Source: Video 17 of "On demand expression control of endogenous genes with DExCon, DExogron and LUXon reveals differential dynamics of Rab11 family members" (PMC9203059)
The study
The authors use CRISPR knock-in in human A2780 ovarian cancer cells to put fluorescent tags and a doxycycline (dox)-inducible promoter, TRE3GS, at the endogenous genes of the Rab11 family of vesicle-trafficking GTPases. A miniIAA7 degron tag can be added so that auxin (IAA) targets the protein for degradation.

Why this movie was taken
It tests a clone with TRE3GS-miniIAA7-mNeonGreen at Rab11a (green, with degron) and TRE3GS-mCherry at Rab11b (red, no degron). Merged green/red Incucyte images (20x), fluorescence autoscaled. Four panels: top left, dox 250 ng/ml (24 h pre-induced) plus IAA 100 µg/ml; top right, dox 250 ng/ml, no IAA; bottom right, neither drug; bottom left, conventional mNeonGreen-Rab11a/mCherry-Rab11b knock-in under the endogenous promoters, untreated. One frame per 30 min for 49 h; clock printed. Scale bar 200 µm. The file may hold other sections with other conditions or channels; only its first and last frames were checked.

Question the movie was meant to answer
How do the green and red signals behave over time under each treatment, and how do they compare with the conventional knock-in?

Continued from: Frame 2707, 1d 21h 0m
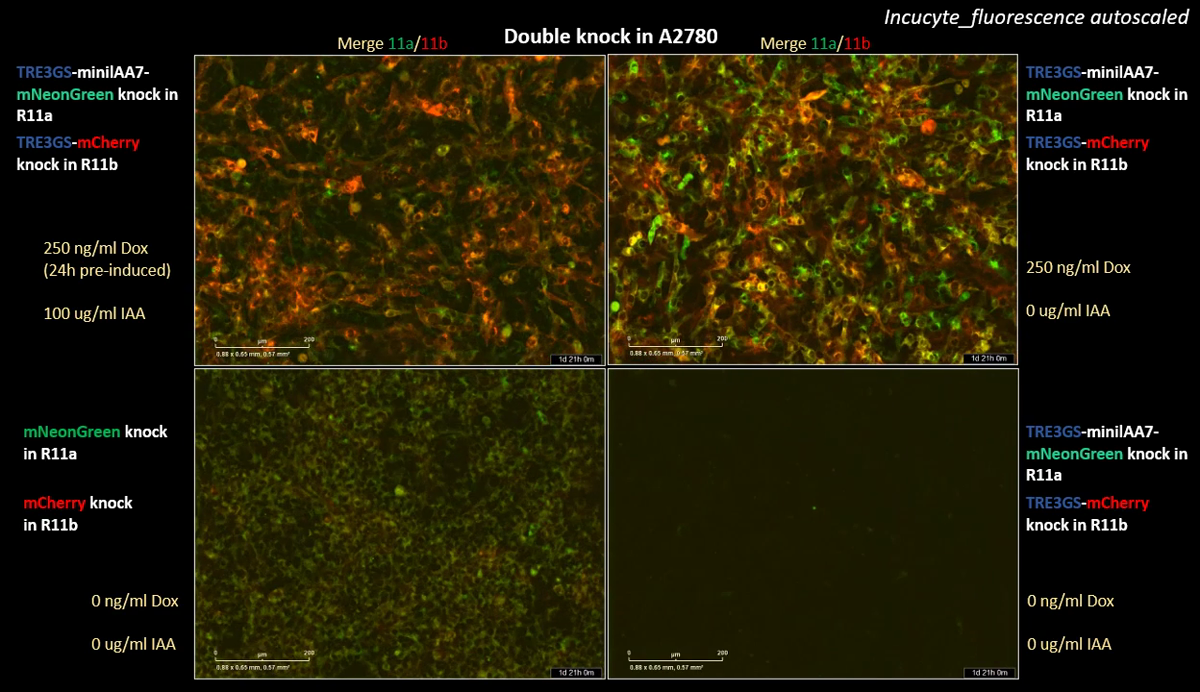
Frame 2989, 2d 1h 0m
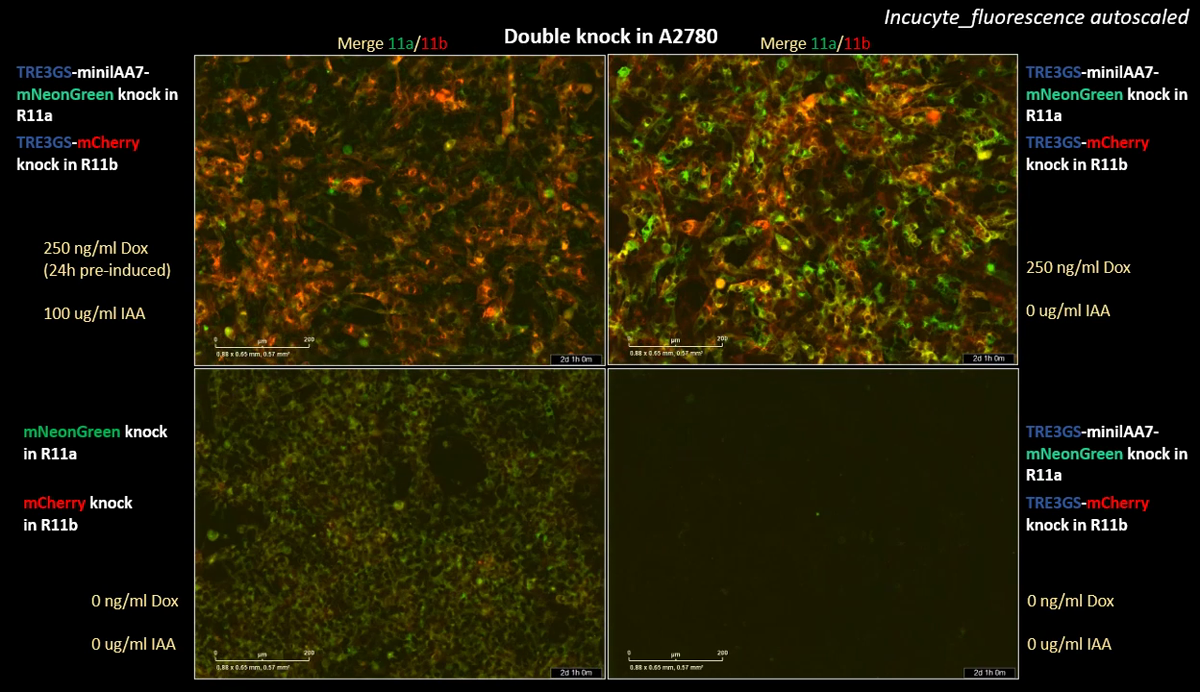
By 49 h the auxin-treated cells have settled into selective but incomplete Rab11a depletion. With no very bright escaper left to skew the display, most still show mCherry-Rab11b above mNeonGreen-Rab11a, while mixed cells and a few small round Rab11a-positive ones persist. The mNeonGreen background is back at its first-day level, yet only about 3 strongly Rab11a-dominated cells remain, against 30 or so at 15–20 h, so this loss is not a display effect. Degradation therefore probably balances dox-driven synthesis rather than finishing. These cells remain motile: one Rab11b-rich cell sends out a side process at 1d 21h 30m, withdraws it, and ends as a flatter, spindle-shaped body beside the same small Rab11a-positive neighbour. A faint Rab11a-positive streak, probably the faded escaper, also creeps onward.

Dox-only cells keep both paralogues, with many double-positive. Their compact Rab11b-rich cell remains undivided for another 4 h, which favours arrest or a loosely attached, perhaps giant cell over normal division.

Undrugged cells stay dark, confirming tight control. Conventional knock-in cells keep their even expression, but a rounded gap opens steadily in the dense layer, from about 90 µm wide at 1d 23h to about 120 µm at 2d 1h. Its gradual growth fits the layer pulling apart or cells detaching.

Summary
The edited cells make Rab11a and Rab11b, recycling-endosome GTPases, only when dox activates TRE3GS, while auxin should send miniIAA7-tagged Rab11a to the proteasome. Without drug, the cells stay essentially dark for 49 h, so leak is small. With dox alone, mNeonGreen-Rab11a appears faintly at about 3 h and is bright in most cells by 6 h. mCherry-Rab11b becomes visible from about 7–7.5 h, probably later because mCherry is dimmer. The balance levels off near 20 h, leaving a lasting mixture of Rab11a-rich, Rab11b-rich and double-positive cells. With dox plus auxin, pre-induced cells begin with both proteins. Strongly Rab11a-dominated cells fall early, from about 50 to about 20 by 5–6 h, and only about 3 remain at 2d 1h. The apparent swings between, including the marked Rab11b dominance from about 1d 10h, largely follow how one very bright cell sets the display range. Residual Rab11a persists, probably because degradation competes with continued synthesis. A few cells keep abundant Rab11a for many hours while crawling and rounding. Conventional knock-in cells express both proteins more evenly throughout as their layer becomes dense.

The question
The movie answers this partly. Induction is clear: dox-only cells match undrugged cells at 0h but express both paralogues strongly at 16h 30m and 23h 30m, while undrugged cells stay dark. Auxin selectivity is supported best at 2d 1h: at the same background display level as 15–20 h, strongly Rab11a-dominated cells fall from about 30 to 3, while dox-only cells keep about 50. Depletion is slower and less complete than in another movie of this study (Video 15), where degron-tagged Rab11b loses its visible signal by about 10 h. Speed and completeness remain uncertain, because autoscaling distorts ratios and there is no matched pre-induced control without auxin. The dox-only panel is also the same field shown in Video 13, where it is labelled without the degron, so it may not be the same clone. Conventional cells are more uniform and comparatively steady, but autoscaling prevents comparing their absolute levels with the inducible clone.

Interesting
1. Paralogue balance differs between cells of one population, from 0h in pre-induced cells and throughout in dox-only cells. The two loci may fire or be silenced independently. The variation is clear, the cause uncertain. Sort Rab11a-rich and Rab11b-rich cells, test whether the states persist, and measure allele-specific RNA and edited-allele number.

2. One auxin-treated cell keeps intense Rab11a through rounding (about 19h 30m to 23h), lobing at 23h 30m and migration at 1d 10h, then fades over about 3 h from 1d 17h 30m while still elongated and moving. It may have had too little auxin-receptor F-box protein and then regained degradation, or have thinned or left focus. Escape is fairly certain; why it ended is a guess. Sort such cells, sequence the tag, and measure receptor and Rab11a half-life.

3. Division sometimes looks faulty. A dox-only cell splits three ways at 20h 30m and draws back together; an auxin-treated Rab11b-rich cell forms about three lobes at 1d 8h and rejoins with several nucleus-like holes; a dox-only Rab11b-rich cell stays compact and undivided from about 1d 4h to the end. Rab11a depletion causes multinucleation in HeLa cells (PMC13369889), so tagging, imbalance or depletion might disturb cytokinesis, but these are few cells and A2780 cells may do this anyway. Image chromatin and a death marker at shorter intervals, comparing uninduced and parental cells.

